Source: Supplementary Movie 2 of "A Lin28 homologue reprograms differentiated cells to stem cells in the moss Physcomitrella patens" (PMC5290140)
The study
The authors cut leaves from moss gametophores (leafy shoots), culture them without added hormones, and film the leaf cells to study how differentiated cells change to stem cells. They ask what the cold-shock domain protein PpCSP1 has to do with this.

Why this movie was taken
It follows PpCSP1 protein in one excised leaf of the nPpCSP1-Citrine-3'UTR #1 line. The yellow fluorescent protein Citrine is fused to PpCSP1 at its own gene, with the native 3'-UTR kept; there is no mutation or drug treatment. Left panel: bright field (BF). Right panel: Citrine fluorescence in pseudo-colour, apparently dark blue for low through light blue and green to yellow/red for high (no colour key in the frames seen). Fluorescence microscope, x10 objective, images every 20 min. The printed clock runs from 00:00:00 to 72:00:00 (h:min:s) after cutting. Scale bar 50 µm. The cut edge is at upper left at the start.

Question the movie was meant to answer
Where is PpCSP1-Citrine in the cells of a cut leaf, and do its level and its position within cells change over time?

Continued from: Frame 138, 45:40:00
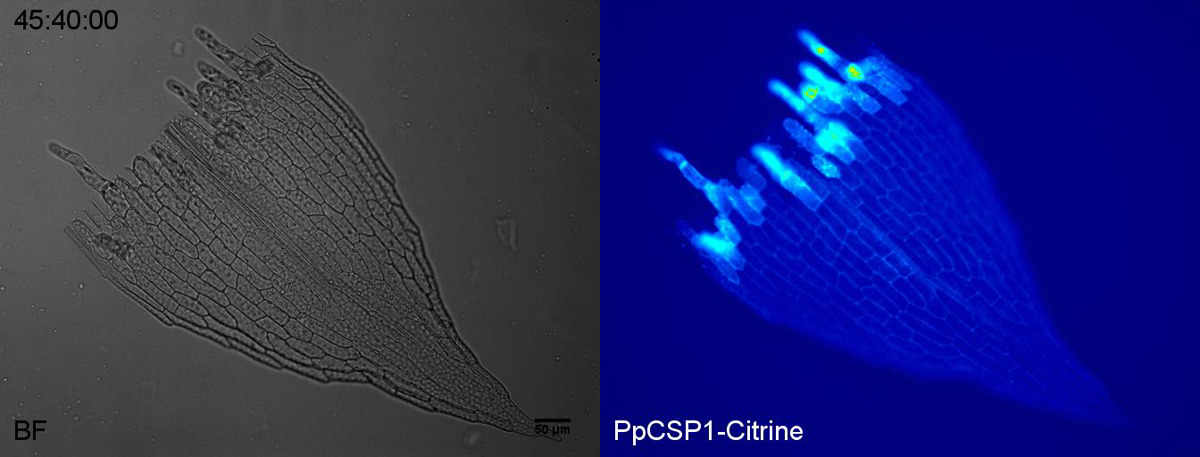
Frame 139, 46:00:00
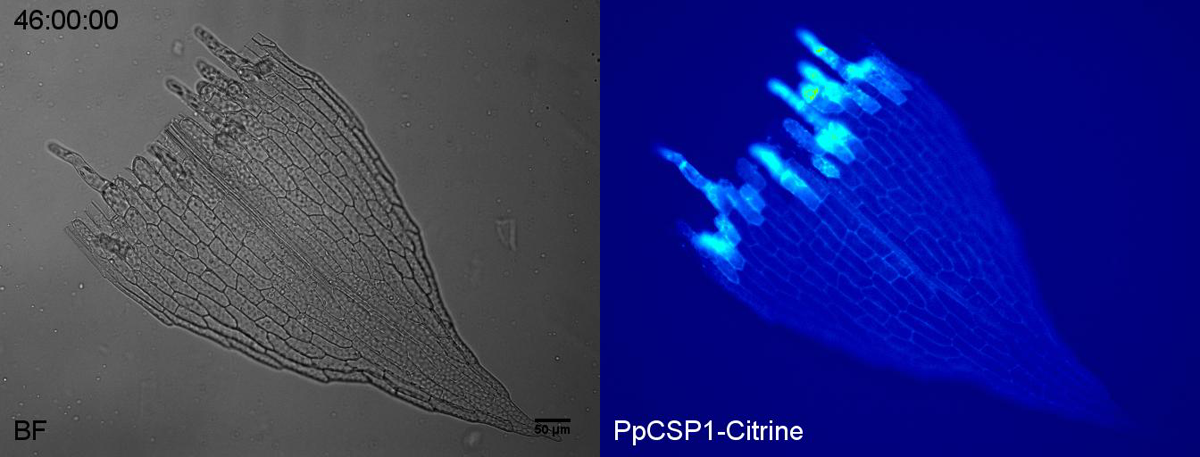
The paired PpCSP1 foci in the second outgrowth are now dispersing, and the tip one does so in the manner of a dividing cell. Between 45:40 and 46:00 the tip focus changes from a compact spot to a weak, narrow bar across the filament, while the basal focus loses its remaining strong signal and the cell around it stays bright. The neighbouring edge cell keeps its patch, though weaker, and other bright edge cells hold their level, so a general drop in illumination is unlikely, although a slight focus shift could blur small structures. PpCSP1 has probably spread back through the cytoplasm as spindle or phragmoplast came apart. Local breakdown is possible but less likely.

A crosswise bar at the tip site fits cytokinesis within the tip cell itself, and so two separate divisions, one apical and one basal, better than a single division shared between the foci. The basal site gives no clear bar, so its division is less certain. The thin line first seen in the first filament also persists. No new wall can be resolved in bright field. The filaments hardly lengthen in 20 minutes, as expected at their slow growth rate, and cells behind the edge remain low in PpCSP1 and leaf-like.

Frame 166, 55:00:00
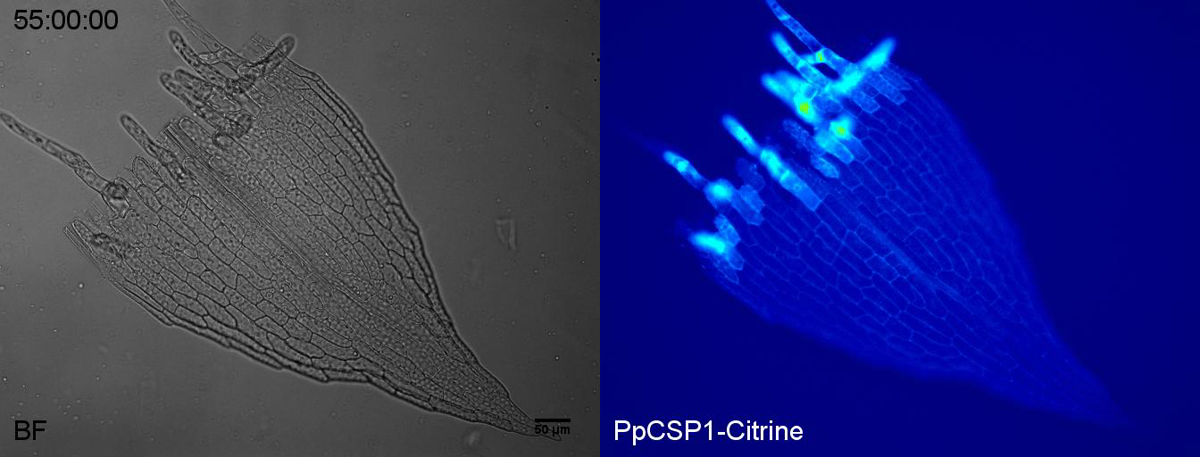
The wound-derived filaments now have several segments and are starting to branch, while PpCSP1 flares in one cell after another. The isolated long filament advances by at least 80 µm (about 9 µm per hour). Toward the opposite margin, the basal cell of the second outgrowth sends out a thick new tip in another direction, so one wound-facing cell has already given rise to two growing ends. From about 51:00 a side bulge also rises from a subapical cell of that filament. PpCSP1 is high there and concentrates strongly at 53:40-54:20, fading by 55:00, which fits division to cut off a branch cell.

A midrib-flanking outgrowth repeats the division sequence. PpCSP1 forms an intense focus at 49:00 that is gone by 50:40, leaving a crosswise boundary near the same place. The cell behind the long filament's tip flares at 54:20. Another focus nearby lasts for hours, so not every spot marks division; it may be dense or overlapping cytoplasm.

The long filament's tip cell becomes much dimmer than the cell behind it. Dilution during growth or turnover could explain this, as could a tip lifting out of focus. Cells behind the edge remain low and leaf-like.

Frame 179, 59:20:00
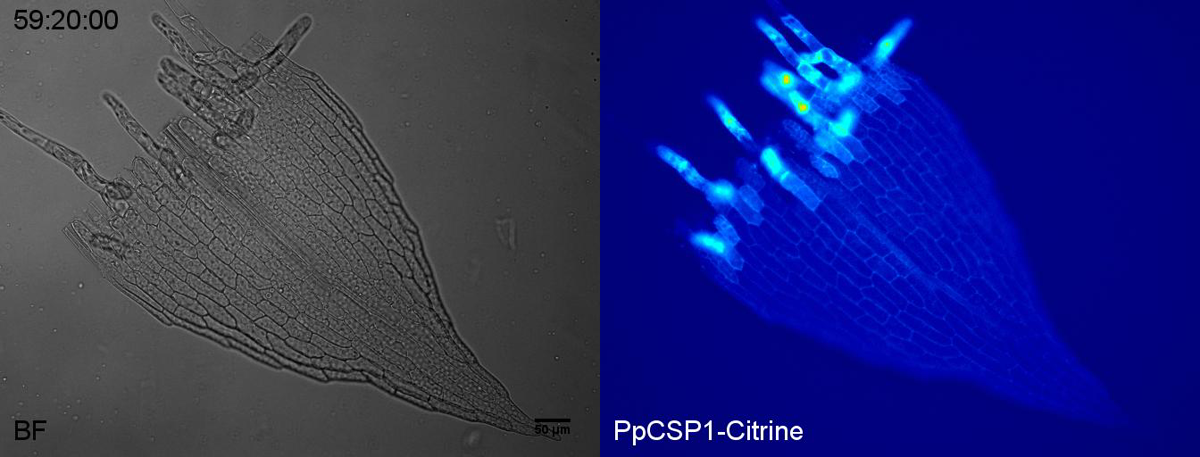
PpCSP1 now flares in the growing tip cells themselves, as expected if the new apical cells are dividing repeatedly while they extend. The midrib-flanking filament and the outgrowth at the far margin each lengthen by roughly 40 µm in 4 h 20 min, about 9 µm per hour. By 58:40 both carry an intense focus that was absent at 58:00, and by 59:20 both foci have largely dispersed. A new focus then appears in a clustered outgrowth beside the midrib.

In the midrib-flanking filament, a dim zone opens behind the bright tip cytoplasm before the flare, probably a basal vacuole, and the rear of the cell looks patchier afterward. This order fits cytoplasm and PpCSP1 gathering around a dividing nucleus or phragmoplast, though no new cross-wall can be made out. Two distant cells peaking together may be coincidence.

One midrib-side focus persists throughout, so it is unlikely to mark a single division. Cells behind the edge stay low and leaf-like.

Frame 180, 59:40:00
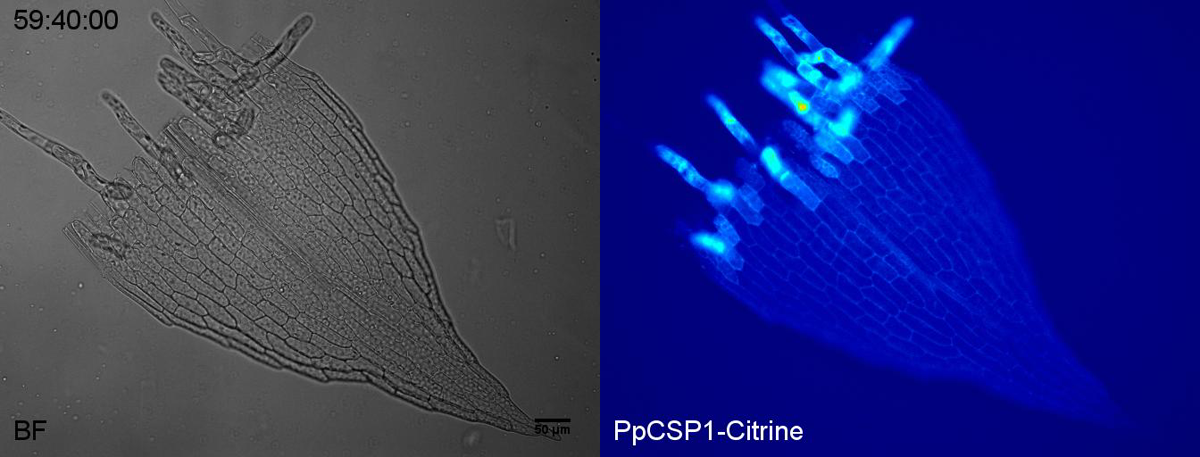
PpCSP1 is spreading back out in the clustered outgrowth beside the midrib, ending a flare that lasted less than about an hour. The focus that had just formed there at 59:20 is gone by 59:40, yet the cell remains bright, which points to redistribution within the cytoplasm more than loss of protein. This fits the brief gathering around a dividing nucleus or phragmoplast proposed earlier, although no new cross-wall can be seen. The leaf's focal plane shifts slightly, but the long-lived focus in the neighbouring cell stays intense, so blur alone is an unlikely cause. That contrast again suggests that the persistent spot is something other than a single division.

In the midrib-flanking filament, the remnant of the 58:40 flare stays at the same place as a weak zone that begins to extend across the cell. It probably marks late cytokinesis, with PpCSP1 left at or beside a forming cell plate, though one frame cannot confirm a wall. A small, weaker spot also sharpens in a neighbouring filament and is too slight to call a division. The tips barely lengthen in 20 minutes, and the cells behind the edge stay low in PpCSP1 and leaf-like.

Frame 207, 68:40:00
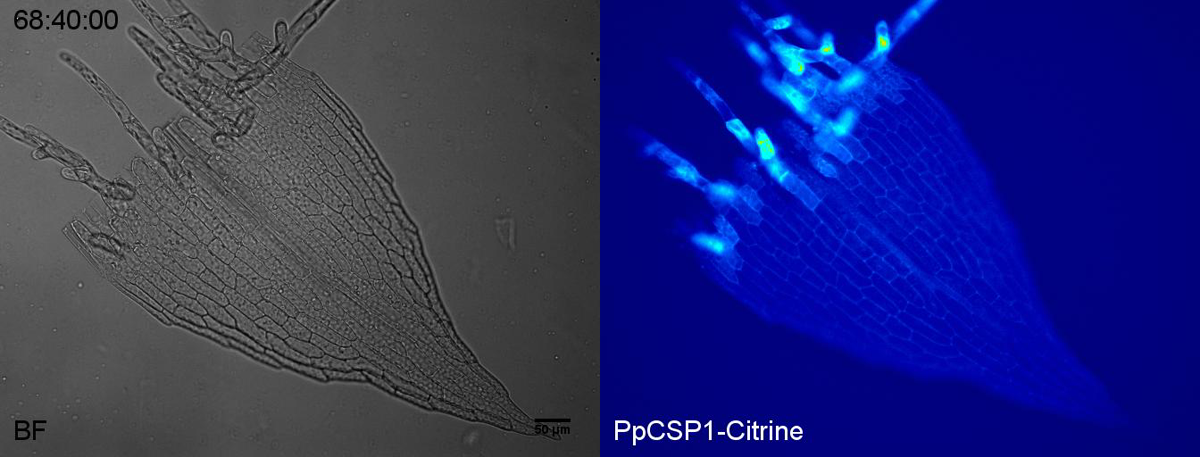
The filaments are no longer just lengthening: they are partitioning and branching in several places. In the midrib-flanking filament, the flare site becomes a thin crosswise PpCSP1 line by 60:40, and a cross-wall is visible there in bright field by about 65:00. The tip meanwhile extends about 80 µm (roughly 9 µm per hour). This ties the spot, the crosswise band and a finished wall together in one cell. The apical cell then dims, especially behind its tip, probably as a vacuole expands, while the subapical cell stays brighter.

Side bulges now appear on many older cells. One rises on the second outgrowth from about 61:20, and PpCSP1 flares in it at 63:20, then narrows to a band at its foot. Two or more emerge on the isolated long filament from about 63:20, and another on the far-margin filament from about 64:20. This fits subapical cells founding new tip-growing apical cells, with PpCSP1 high where growth and division restart. The short midrib-side outgrowth is another branch, growing from the segment behind the midrib-flanking filament. Its focus, intense from about 62:20 to 66:40, is too long-lived to be phragmoplast alone, and a crosswise line replaces it by 68:20.

The older persistent focus finally disperses after 64:00. Cells behind the edge stay low and leaf-like.

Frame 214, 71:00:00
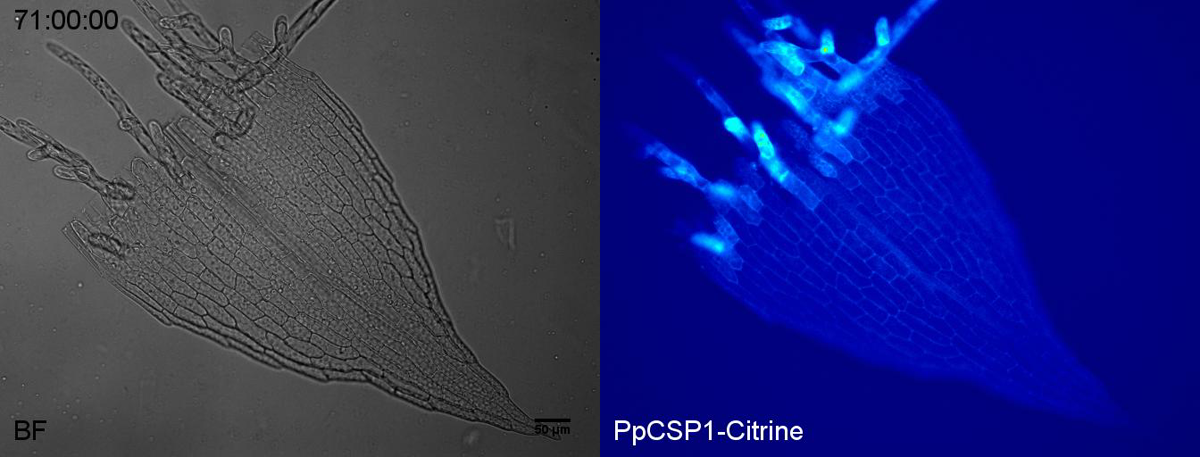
The established filaments keep growing while older cells start new branches, so renewed activity is not confined to the tips. In the midrib-flanking filament, the subapical cell starts with PpCSP1 around a dim centre, probably a vacuole. By 69:20 a small rounded bulge stands out from its side at the distal end, just behind the cross-wall with the apical cell, and it swells through 71:00. The dim centre closes after about 70:00, and by 71:00 bright cytoplasm fills the cell end beside the bulge. In moss filaments, side branches usually arise at this end of a subapical cell, so this is probably a branch forming, with PpCSP1-rich cytoplasm gathering where growth restarts. The apical cell stays much dimmer while its tip advances roughly 25 µm (about 10 µm per hour).

In the short midrib-side outgrowth, a crosswise PpCSP1 band lasts until about 70:00, then weakens into patches while the cell stays bright. This fits material dispersing from a division site, but no new wall can be confirmed. The far-margin branch foci also weaken, mostly in the last 20 minutes, when a focus shift could contribute. Cells behind the edge remain low and leaf-like.

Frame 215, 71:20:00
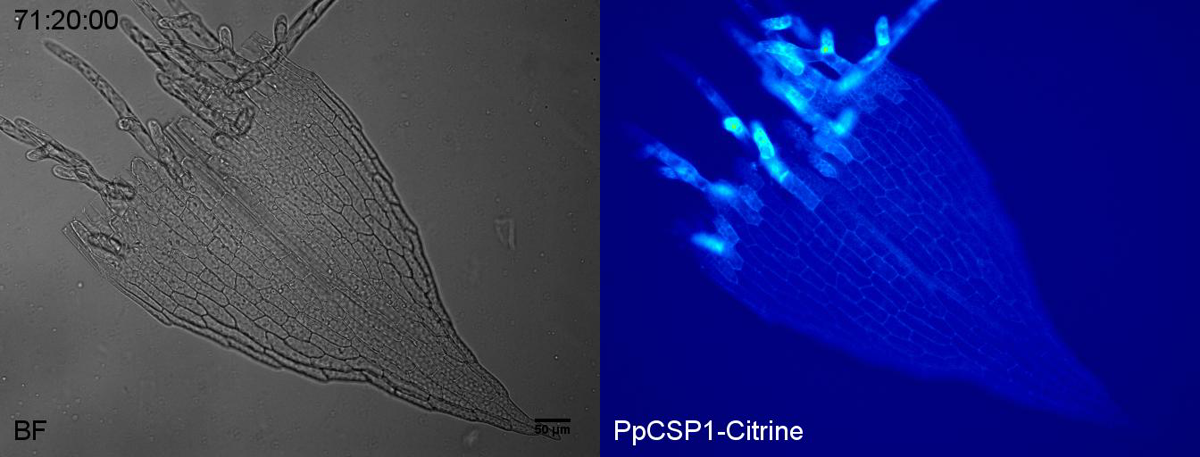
The regenerating leaf changes little in these 20 minutes, but the subapical cell of the midrib-flanking filament moves closer to forming its branch. PpCSP1, which filled its distal end at 71:00, now looks tighter and slightly more intense there, beside the rounded side bulge and next to the cross-wall with the much dimmer apical cell. This continues the earlier gathering of cytoplasm and fits material collecting around a nucleus or future division site as the branch starts. One frame cannot separate that from a small focus change, and no new cross-wall cuts off the bulge yet.

The short midrib-side outgrowth stays bright without re-forming its crosswise band, and the far-margin branches hold roughly their level, so neither shows a new flare. The filaments barely lengthen, as expected at about 10 µm per hour. Cells behind the edge, including those near the margin, keep their walls, chloroplasts and low PpCSP1, so reprogramming remains confined to wound-facing cells and their descendants.

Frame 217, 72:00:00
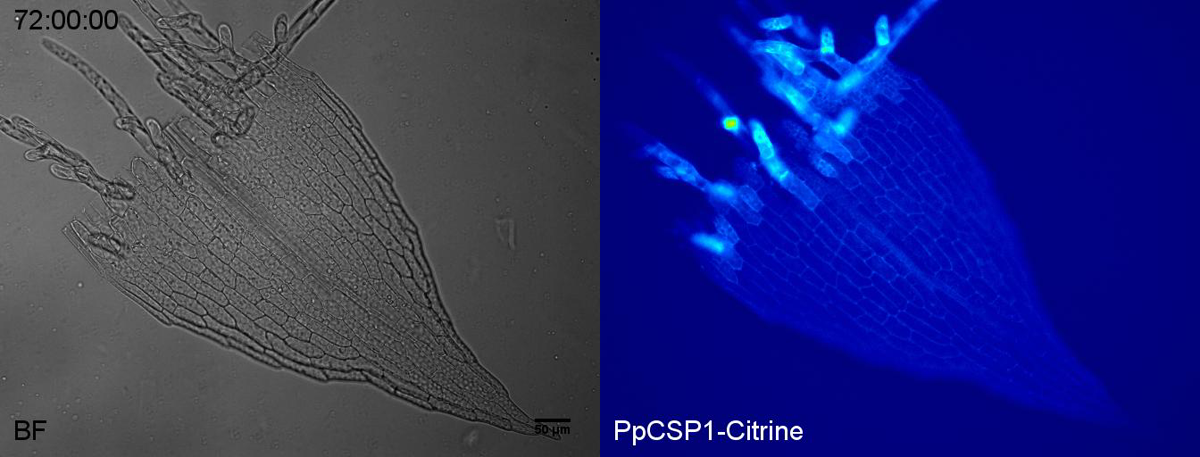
PpCSP1 is still concentrating in the subapical cell of the midrib-flanking filament, which is starting a side branch. Its distal focus tightens and intensifies stepwise through 71:40 and 72:00 beside the rounded side bulge, while the surrounding cytoplasm clears and neighbouring cells hold steady or dim slightly, favouring local gathering over brighter illumination. The apical cell blurs a little, so a small focus shift may add to the contrast. PpCSP1-rich cytoplasm, perhaps with a nucleus or division apparatus, is likely massing where a branch apical cell would form. It resembles the round spots seen just before crosswise bands in other cells, but the movie ends before any band or wall appears.

The short midrib-side outgrowth stays bright around round, dim-centred compartments, probably vacuoles or nuclei, so nuclear enrichment remains unsupported. Filaments barely lengthen. At 72 hours, PpCSP1 remains high in many wound-derived cells with renewed growth, varies between segments, and is low in leaf cells behind the edge. The isolated edge cell beside the midrib, the first to accumulate PpCSP1, has dimmed and never sprouted, so an early rise does not guarantee a change of fate. The movie shows association, not whether PpCSP1 causes the fate change.

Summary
Cutting exposes a row of differentiated leaf cells, and many of those cells, but not the ones behind them, change fate. At 00:00 PpCSP1-Citrine is low everywhere. It starts rising in an isolated wound-facing cell by about 03:40 and in several edge cells by 05:20, spans most of the edge by 11:00, and is tightly confined there by 25:00. The cells probably make more PpCSP1 or degrade its mRNA or protein more slowly after losing a neighbour. By 34:00 edge cells diverge: some keep rising, others level off or dim, and one empties and apparently dies at 28:00–30:40.

The first cell bulges at about 33:00, roughly a day after the early rise, and at least three tips are growing by 37:40. Filaments extend at up to about 10 µm per hour, slower at first, as expected of chloronema-like cells. PpCSP1 flares repeatedly as round spots that become crosswise bands, in cells that are dividing. Side branches emerge from about 51:00 and become common after 61:00. At 72:00 leaf cells behind the edge still look differentiated and have low PpCSP1.

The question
The movie answers clearly at tissue level: PpCSP1-Citrine rises in wound-facing cells and stays high, though unevenly, in many of their descendants (compare 00:00, 11:00, 38:00 and 72:00). The rise precedes visible outgrowth. It does not guarantee it: the isolated cell that rose first later dims and never sprouts.

Within cells, signal mostly fills the cell body, consistent with cytoplasm, and redistributes during division. The order is round spot, crosswise bar, then thin lasting line, within about 20–60 minutes (37:00–38:00, 43:40–45:00, 58:40–60:40). In the midrib-flanking filament a bright-field cross-wall appears at the marked place by about 65:00. Other foci last for hours and are not explained by single divisions. Without nuclear or microtubule markers, at x10, binding to the phragmoplast and nuclear entry remain unproven. Nor does the movie show that PpCSP1 causes reprogramming.

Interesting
1. PpCSP1 gathers at division sites. Three cells pass from spot to bar almost together at 37:00–37:40. In the authors' movie of another tagged leaf, foci and crosswise lines also appear in the new filaments. It could bring bound RNAs to the phragmoplast, or simply follow crowded cytoplasm. High confidence for a link with division, low for a function. Test with confocal imaging of histone and tubulin markers, and free Citrine as a control.

2. The protein response nearly stops at the first living cell row (16:00–25:00), and this may be set after transcription. In the authors' promoter-reporter movie, promoter activity rises within 2–6 h in many cells, including some behind the edge, well before Citrine is visible there and only at the edge. In their nosT line, which lacks the native 3'-UTR of this line, many cells behind the edge accumulate Citrine by about 25 h. High confidence in the pattern, moderate in a role for the 3'-UTR, since each comparison is one leaf. Measure mRNA stability in edge and inner cells, and ablate single cells within intact leaves.

3. PpCSP1 is not simply highest in apical cells. The midrib-flanking filament's tip cell dims while its subapical cell concentrates signal beside a side bulge (69:20–72:00). In the authors' movie of growing protonemata, tip cells and young branches are both bright while the cells between are dim, so PpCSP1 may track renewed growth or dense cytoplasm. Moderate confidence. Use ratio imaging against a constitutive cytoplasmic marker, filming until branches form.

